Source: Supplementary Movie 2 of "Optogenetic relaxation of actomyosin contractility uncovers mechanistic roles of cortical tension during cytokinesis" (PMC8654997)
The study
The authors build an optogenetic tool, OptoMYPT, meant to act on non-muscle myosin II in chosen parts of a cell. A membrane anchor (Stargazin-mEGFP-iLID, not displayed here) is designed to bind SspB in blue light. SspB is fused to MYPT169, a fragment of MYPT1 that binds the phosphatase subunit PP1c, which acts on myosin light chains.

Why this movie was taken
It compares a control with the tool under local illumination in cultured MDCK (dog kidney) cells. Upper row: control cell with SspB-mScarlet-I, lacking MYPT169. Lower row: cell with SspB-mScarlet-I-MYPT169. Left column: the mScarlet-I fusion protein. Right column: Lifeact-miRFP703, which marks F-actin. Both are in greyscale. A cyan rectangle indicates the blue-light area (500 ms pulses every 20 s); in the matching quantification the light was on from 10 to 50 min, probably also here. The clock runs from 00:00 to 01:00, read as hours:minutes, so 31 frames are about 2 min apart. Scale bar 20 µm.

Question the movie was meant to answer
Does local blue light change the distribution of the fusion protein, the F-actin or the cell outline, where and when, and do the two cells differ?

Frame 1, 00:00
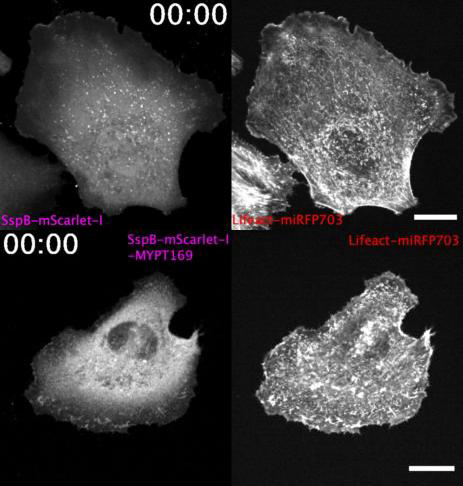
Each MDCK cell is held in shape by a balance between adhesion to the substrate and pull from its actomyosin cortex and stress fibres. Non-muscle myosin II pulls on actin when its regulatory light chain is phosphorylated, and PP1c, targeted by MYPT1, removes that phosphate. The experiment asks whether bringing MYPT169, and presumably PP1c with it, to a patch of membrane relaxes the cortex there. SspB alone controls for light and recruitment.

Both cells are still in the dark state, with no illumination box, and neither fusion protein is concentrated in one sector of the membrane. Control SspB-mScarlet-I fills the cytoplasm and enters the nucleus freely, with scattered puncta that may be vesicles or aggregates. The MYPT169 fusion is cytoplasmic but depleted from two dark oval areas, probably nuclei or nuclear lobes; its larger size, with bound PP1c, could slow nuclear entry. It also marks short streaks near the broad margin opposite the narrow lobe. These coincide closely with Lifeact-labelled bundles, whereas control SspB matches F-actin only weakly, so some MYPT169 is probably actin-associated even in the dark.

Lifeact shows the control cell under tension, with actin bundles along concave, non-adherent edges between anchored corners. The MYPT169 cell has mainly short bundles and puncta, with one concave edge. This could reflect some dark activity of the tool or ordinary cell-to-cell variation, so each cell is best compared with its own start.

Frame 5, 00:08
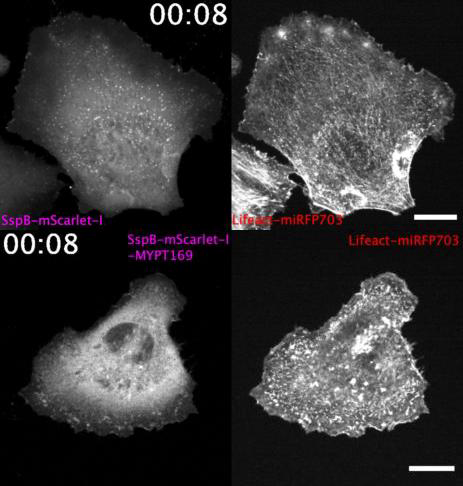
Both cells are remodelling their actin before any illumination box appears, so these changes form the dark baseline. In the control, rings of F-actin assemble just inside two concave edges, visible at 00:06 and clearer by 00:08. They are probably circular dorsal ruffles or local actin waves driven by Arp2/3 branching, though podosome-like assemblies are possible. SspB-mScarlet-I is faintly raised at the same places, which fits thicker, folded cytoplasm better than recruitment. The tense edge bundles persist beside them, while F-actin puncta around the nucleus thin out.

The MYPT169 cell is already reshaping along one axis. It pulls in the adherent corner beside its notch, mostly within the first two minutes, and the adjoining flank keeps withdrawing, by about 6 µm in all. Fine projections, probably retraction fibres, remain as that side straightens. Meanwhile the broad margin opposite the narrow lobe moves out by a little over 1 µm on average, so the spread area hardly changes. Adhesion release under residual tension, with protrusion elsewhere, would explain this; it argues against complete dark relaxation but does not measure myosin activity. Its F-actin becomes more punctate, with fewer short bundles. The fusion remains cytoplasmic, without a new local membrane patch.

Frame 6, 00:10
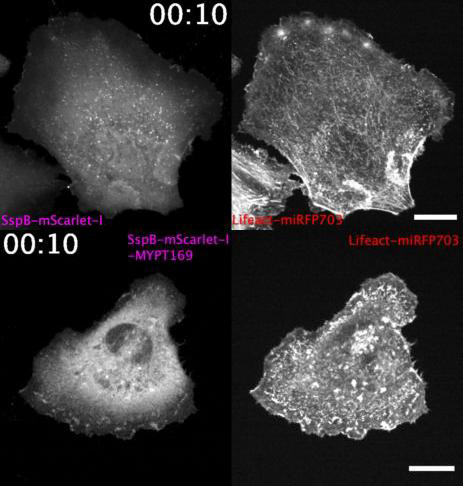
Neither cell shows a light response yet. The clock has reached the presumed start of illumination, but no box is displayed, and both fusion proteins remain cytoplasmic without a new membrane patch.

In the control, the actin rings expand into wider, broken loops and arcs within two minutes, leaving dimmer centres. Polymerization advancing at the rim while actin disassembles behind it would explain this. It favours travelling actin waves or circular ruffles, which in other cells are propagating fronts of actin polymerization [PMC5481797], over static assemblies, although podosome rosettes can also expand. SspB-mScarlet-I now outlines rounded patches at both sites, still consistent with thicker or folded cytoplasm. Taut bundles persist at the lower corner, while a small protrusion roughens the upper end of the nearby concave edge.

The MYPT169 cell keeps creeping in the dark: its broad margin gains about another half micrometre, for nearly 2 µm since 00:00, and its concave flank withdraws a little further. Any later advance of that margin must therefore be judged against about 0.2 µm per minute without light. F-actin in the narrow lobe gathers into brighter short ribbons and clusters, perhaps from new assembly or bundling. Since no matching MYPT169 enrichment appears, this is best treated as baseline turnover rather than local phosphatase recruitment.

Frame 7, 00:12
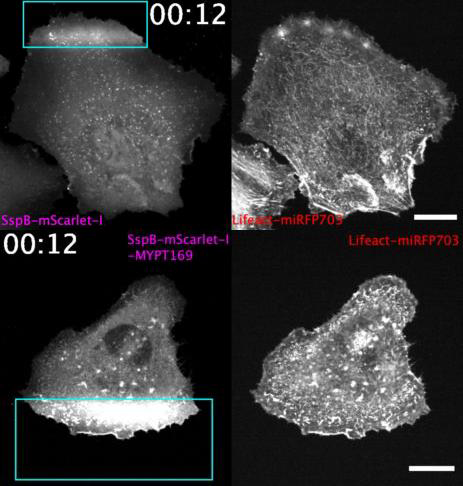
Blue light now recruits both fusions. Within two minutes SspB-mScarlet-I and SspB-mScarlet-I-MYPT169 concentrate in the illuminated margins while the rest of each cell dims, so the soluble pool is probably being captured by lit iLID on the membrane. The sharp falloff near the box edge fits slow anchor diffusion and dark reversion of iLID within a minute or so. The control recruits too, so MYPT169 is not needed for binding. The unlit body loses about 30% of its signal in the MYPT169 cell but only about 13% in the control, perhaps because a much larger share of the MYPT169 cell is lit.

With its cytoplasm dimmer, the MYPT169 cell shows fusion puncta outside the box, many matching F-actin clusters already present. They may be membrane folds capturing stray-activated anchors, or actin-associated MYPT169 newly exposed.

Relaxation is not yet evident. The MYPT169 cell's lit margin barely moves, gaining only a thin F-actin line along part of it, while its unlit concave flank pulls in by another micrometre or so, continuing the dark trend. The control's lit sector keeps its actin foci, while its distant actin ring opens further, independent of recruitment.

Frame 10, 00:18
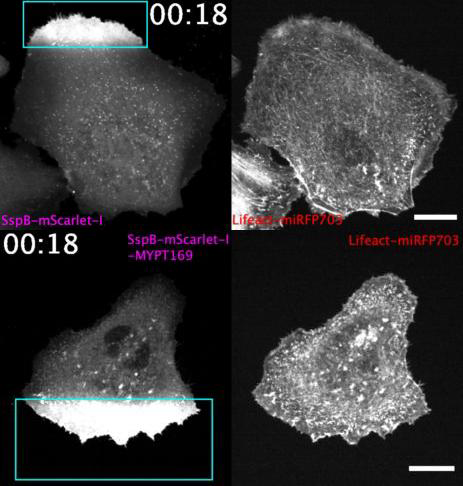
The MYPT169 cell changes how its lit margin protrudes more than how fast. Mostly after 00:14, pointed projections advance up to about 4 µm beyond the old edge while the margin between them lags, so the average gain is only a little over 1 µm. That is about the 0.2 µm per minute already seen in the dark, so it fits local relaxation but cannot yet be told from the earlier creep. The continuous edge F-actin line has largely broken into segments. PP1c may be dephosphorylating myosin light chains, so weakened contraction no longer restrains polymerization; retained adhesions or residual cortex could explain the unevenness. The unlit concave flank withdraws another micrometre or more, so pull probably persists there. Coarse F-actin ribbons also become finer in the unlit narrow lobe, so actin loss is not clearly local.

The control's lit edge barely moves although its SspB-mScarlet-I now also saturates the display, which argues against light or recruitment alone driving protrusion. Its marginal F-actin foci fade, however, so that loss does not require MYPT169. The MYPT169 cell's body has drained to about half its dark level, whereas the control's has levelled off after losing about a fifth.

Far from the light, the control's actin rings disintegrate and a thin lamella spreads past the taut bundle at a concave edge. Such spontaneous protrusion keeps the MYPT169 effect provisional.

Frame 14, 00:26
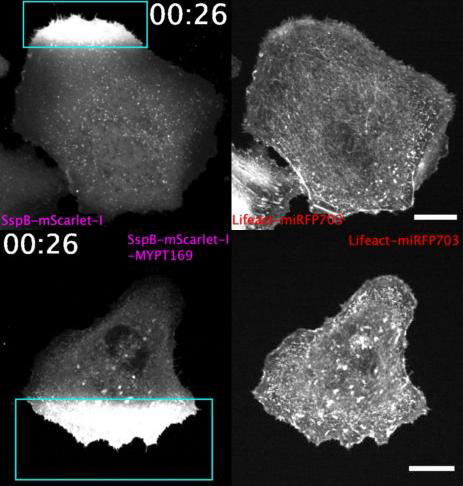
The MYPT169 cell first renews its lit margin and then resumes extending it. Between 00:18 and 00:20 the membrane fills in between the pointed projections, and there is almost no net gain until 00:22. The edge then becomes scalloped again, with tips in new positions: the foremost point ends about 2 µm further out and the whole front about 1.5 µm. Actin assembly probably keeps pushing while adhesions and residual contraction pull notches back. Relaxation may therefore be partial, though membrane tension or slow adhesion formation could also limit spreading. Short F-actin bundles persist inside the lit sector, so MYPT169 recruitment has not dismantled the actin network there.

Outside the light, its F-actin cluster near the nuclear region shrinks, but several fusion puncta hardly move, favouring anchored structures over freely transported vesicles.

The control's lit margin only ruffles, despite sustained recruitment. Its clearest advance is unlit: the lamella beyond the taut bundle spreads several micrometres, while nearby actin clumps break into puncta. Spontaneous protrusion therefore still rivals the MYPT169 response in size.

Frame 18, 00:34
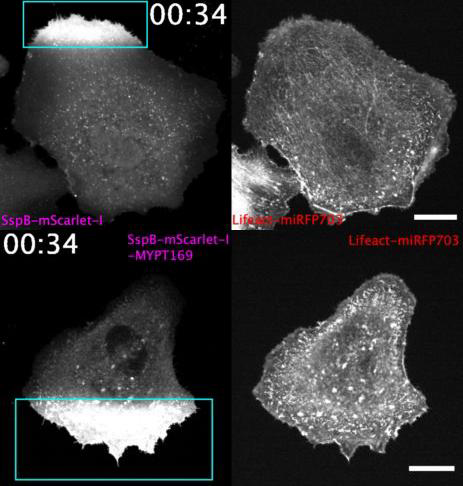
The MYPT169 cell now extends its lit margin further, as narrow outgrowths rather than an even sheet. Its central projection lengthens progressively by about 5 µm, mostly after 00:28, and a neighbouring one also advances while the notches between them lag. The new tips have thin F-actin outlines and dim interiors, so polymerization is probably pushing where myosin restraint is weak, with adhesions or residual tension holding the notches. The unlit lobe and far corner barely move, and the spread area, which was constant in the dark, is now clearly growing. Both strengthen the case for local action.

Outside the light, the perinuclear actin cluster disperses into puncta, and the concave unlit edge acquires a smoother, continuous F-actin line. That suggests contractile organization persists there, although Lifeact does not measure tension.

The control's lit margin stays in place. Its unlit lamella has largely stopped advancing but gains a bright actin patch as part of the bundle behind it fades. Both recruited fusions look dimmer toward the flanks, but the control's unlit body and its neighbour dim at the same time, so this is partly an overall brightness swing and need not mean MYPT169-specific release.

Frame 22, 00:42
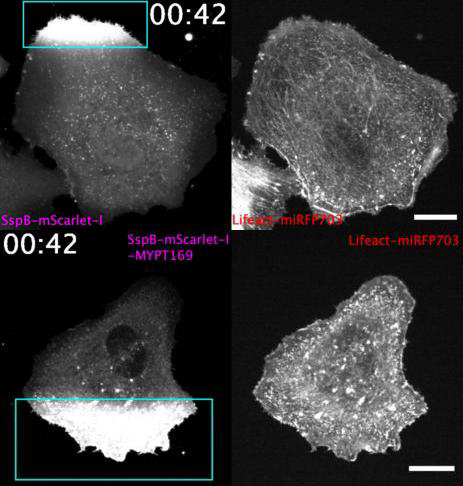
The MYPT169 cell is turning its narrow outgrowths into a broader lit margin. The central spike loses its fine tip by 00:36, and by 00:42 rounded lobes with thin F-actin rims occupy that front. Little is gained in forward reach, but one flank moves outward by roughly 6 µm, mostly after 00:36. Branched actin assembly probably fills in along the earlier projections while weakened myosin pull lets the gains persist, though deep notches show that restraint is still uneven. The distant lobe keeps its outline.

F-actin clusters grow coarser near the illumination boundary, and fusion streaks sharpen there. MYPT169 recruitment therefore does not simply abolish actin bundling; weaker myosin-driven turnover might even let clusters enlarge, but similar ones formed before light. The concave edge's continuous F-actin line becomes patchier, weakening its earlier reading as stable contractile organization.

The control's lit margin still only ruffles. Fine, curved F-actin bundles become more distinct in its interior toward the lit side, so recruiting SspB alone neither drives comparable spreading nor dissolves the network.

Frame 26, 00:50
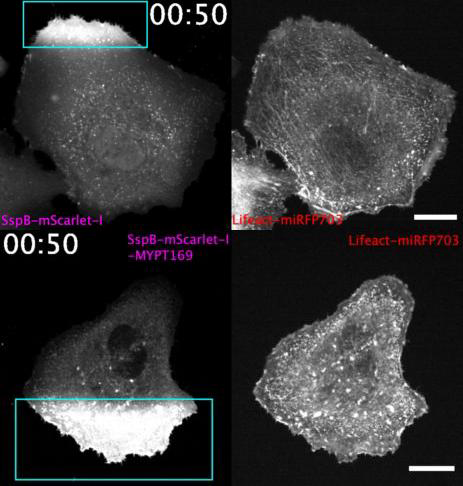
The MYPT169 cell now consolidates the ground its lit margin has gained. The rounded lobes give way to short tips by 00:46, then the notches between them fill until the front is more continuous. The average and foremost edges each advance by only about a micrometre, less than half the earlier pace, so actin assembly probably still pushes while membrane tension, adhesion or remaining contraction sets a new limit. The sector does not snap back, as expected if myosin pull stays low.

Its elongated F-actin clusters near the illumination boundary become mostly rounder puncta, and the matching fusion streaks fade. The enlargement noted earlier was therefore transient. F-actin also reorganizes in the unlit narrow lobe, whose tip now has a dim band behind its rim, so actin remodelling alone does not mark MYPT169 action.

The control's lit edge again only ruffles, drawing back by a fraction of a micrometre rather than advancing. Away from it, its lower margin keeps its shape while F-actin puncta gather at the corner facing the neighbouring cell. Its recruited SspB stays confined; it looks dimmer at 00:50, but the unlit cytoplasm falls and rises with it from frame to frame, so no loss of binding is shown.

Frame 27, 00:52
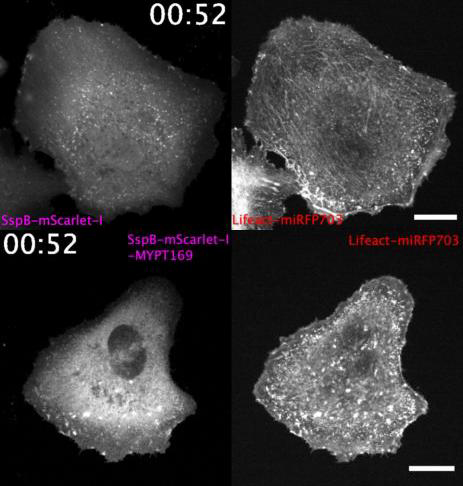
Both cells release most of their recruited fusion within two minutes of the blue light ending: the boxes are gone, the bright sectors collapse and the cytoplasm brightens again. A residue is still brighter than in the dark state along the formerly lit margins. iLID reverts in the dark within about a minute, freeing SspB to diffuse back. Whole-cell fusion signal is about what it was before light, so the earlier cytoplasmic dimming was mainly reversible capture rather than bleaching. The MYPT169 fusion again stays out of the nuclear area, while SspB alone hardly does.

The MYPT169 cell's advanced margin neither retracts nor extends yet. Kinases would need to rephosphorylate myosin light chains and contractile filaments reassemble, while new adhesions may hold the edge. That sector now looks dimmer than the cell body, as expected for a thin lamella. Bright fusion puncta along its inner part lie near F-actin clusters. Since fusion and F-actin already matched there before light, some are probably actin-associated MYPT169, while others may be light-captured protein not yet released.

The control keeps its outline, and its interior F-actin fibres look only slightly more distinct.

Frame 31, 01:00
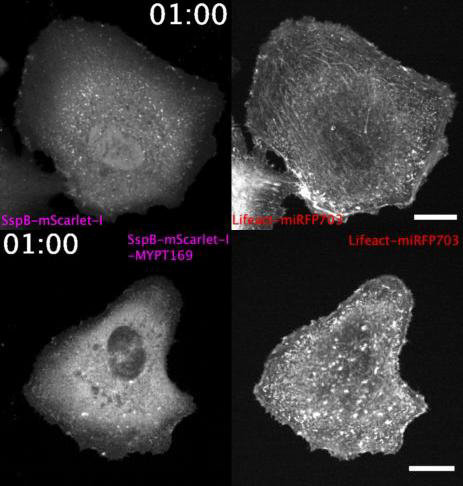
Both cells finish clearing their light-recruited protein, mostly by 00:54, but the MYPT169 cell keeps nearly all the margin it gained. Over ten dark minutes its formerly lit front stays within a fraction of a micrometre on average, with small tips reshaping along it and the foremost one pulling in by about a micrometre. Outward growth has also stopped. Slow recovery of myosin phosphorylation could explain the persistence, but so could new adhesions or continued actin assembly, so the movie does not show whether contractility has returned.

The brightest fusion puncta in that sector fade to their dark-state contrast while Lifeact puncta remain abundant there, so their extra signal was probably residual light-captured protein. The fainter fusion pattern that remains still follows the F-actin, as it did before light, which fits a smaller actin-associated pool of MYPT169.

In the control, the nucleus, nearly level with its surroundings at 00:52, gradually becomes about 15% brighter, most clearly from 00:56. SspB-mScarlet-I is probably small enough to re-enter through nuclear pores, lagging behind cytoplasmic recovery, whereas the MYPT169 fusion stays excluded. The control's outline holds, while long, fine F-actin bundles stand out more in its interior.

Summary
MDCK cells hold their outline by balancing actomyosin pull against adhesion and actin-driven protrusion. Light-activated iLID captures SspB, and the MYPT169 fusion should bring PP1c to the membrane to dephosphorylate myosin light chains. Before light, both cells already remodelled: the control formed spreading actin rings (00:06–00:10), while the MYPT169 cell pulled in a corner and flank and crept outward by nearly 2 µm along the margin that was later lit. By 00:12 both fusions concentrated in the lit margins as the cytoplasm drained. Under light the MYPT169 cell pushed that edge out, first as pointed projections (00:18), then lobes that widened and filled in by 00:50. The front advanced about 7.5 µm on average and 11 µm at its foremost point, and the cell's spread area, constant in the dark, grew by about 9%. Weakened myosin restraint probably let polymerization win, without dissolving the F-actin. The control's lit edge ruffled and drew back by about a micrometre, although its unlit concave side spread a lamella by 00:26. Both fusions were mostly released by 00:52; the MYPT169 cell then stopped growing but kept nearly all its gain to 01:00.

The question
Partly answered. Fusion redistribution is clear: both proteins concentrate in the lit sector by 00:12 and mostly leave by 00:52. The outline differs between cells: the MYPT169 cell extends its lit margin (00:18, 00:34, 00:50) while its unlit lobe stays largely in place, whereas the control's lit margin does not advance. But the MYPT169 margin was already moving at about 0.2 µm per minute before light, the same average pace as under light. What is new under light is net spreading, a faster phase from about 00:24 to 00:42, and a halt around light-off, after slowing from 00:42. F-actin gives no clear local answer, because bundles and puncta change in and out of the light in both cells. The link to myosin stays inferred, since neither phosphorylation nor force is shown. There is one cell per condition, the lit areas differ, and the control protrudes spontaneously elsewhere.

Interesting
The MYPT169 cell's protrusion outlasts recruitment by at least ten minutes. New adhesions may hold it, or contractility may recover slowly. Persistence is clear in this cell, the cause is not. Imaging paxillin and a myosin light chain, with traction force and longer dark periods before and after light, would separate these and show whether the early creep was dark activity of the tool.

The MYPT169 fusion matches fine F-actin structure in its broad margin before any light, much more closely than control SspB does, and still does so at 01:00. MYPT169 may bind actomyosin there, though folds or thicker cytoplasm could contribute. A PP1c-binding mutant and a membrane marker would test this.

The MYPT169 cell's two dark nuclear areas, probably lobes of one clefted nucleus, turn from side by side at 00:00 toward alignment with the lit sector by 00:50. Unequal cortical pull could turn them, but the turn had begun by 00:12, as the flank withdrew, so I doubt light started it. Nuclear tracking with the light at different sides would test this.

The control's nucleus, about 10% brighter than nearby cytoplasm before light, is briefly more distinct as the cytoplasm drains (00:12–00:14), nearly level at 00:52, and about 15% brighter at 01:00. Slow exchange through nuclear pores explains the lag in both directions; the small final excess could be cytoplasmic thinning, focus or retention. I am fairly sure of the lag, unsure of the excess. A volume marker, optical sections and nuclear photobleaching would help.

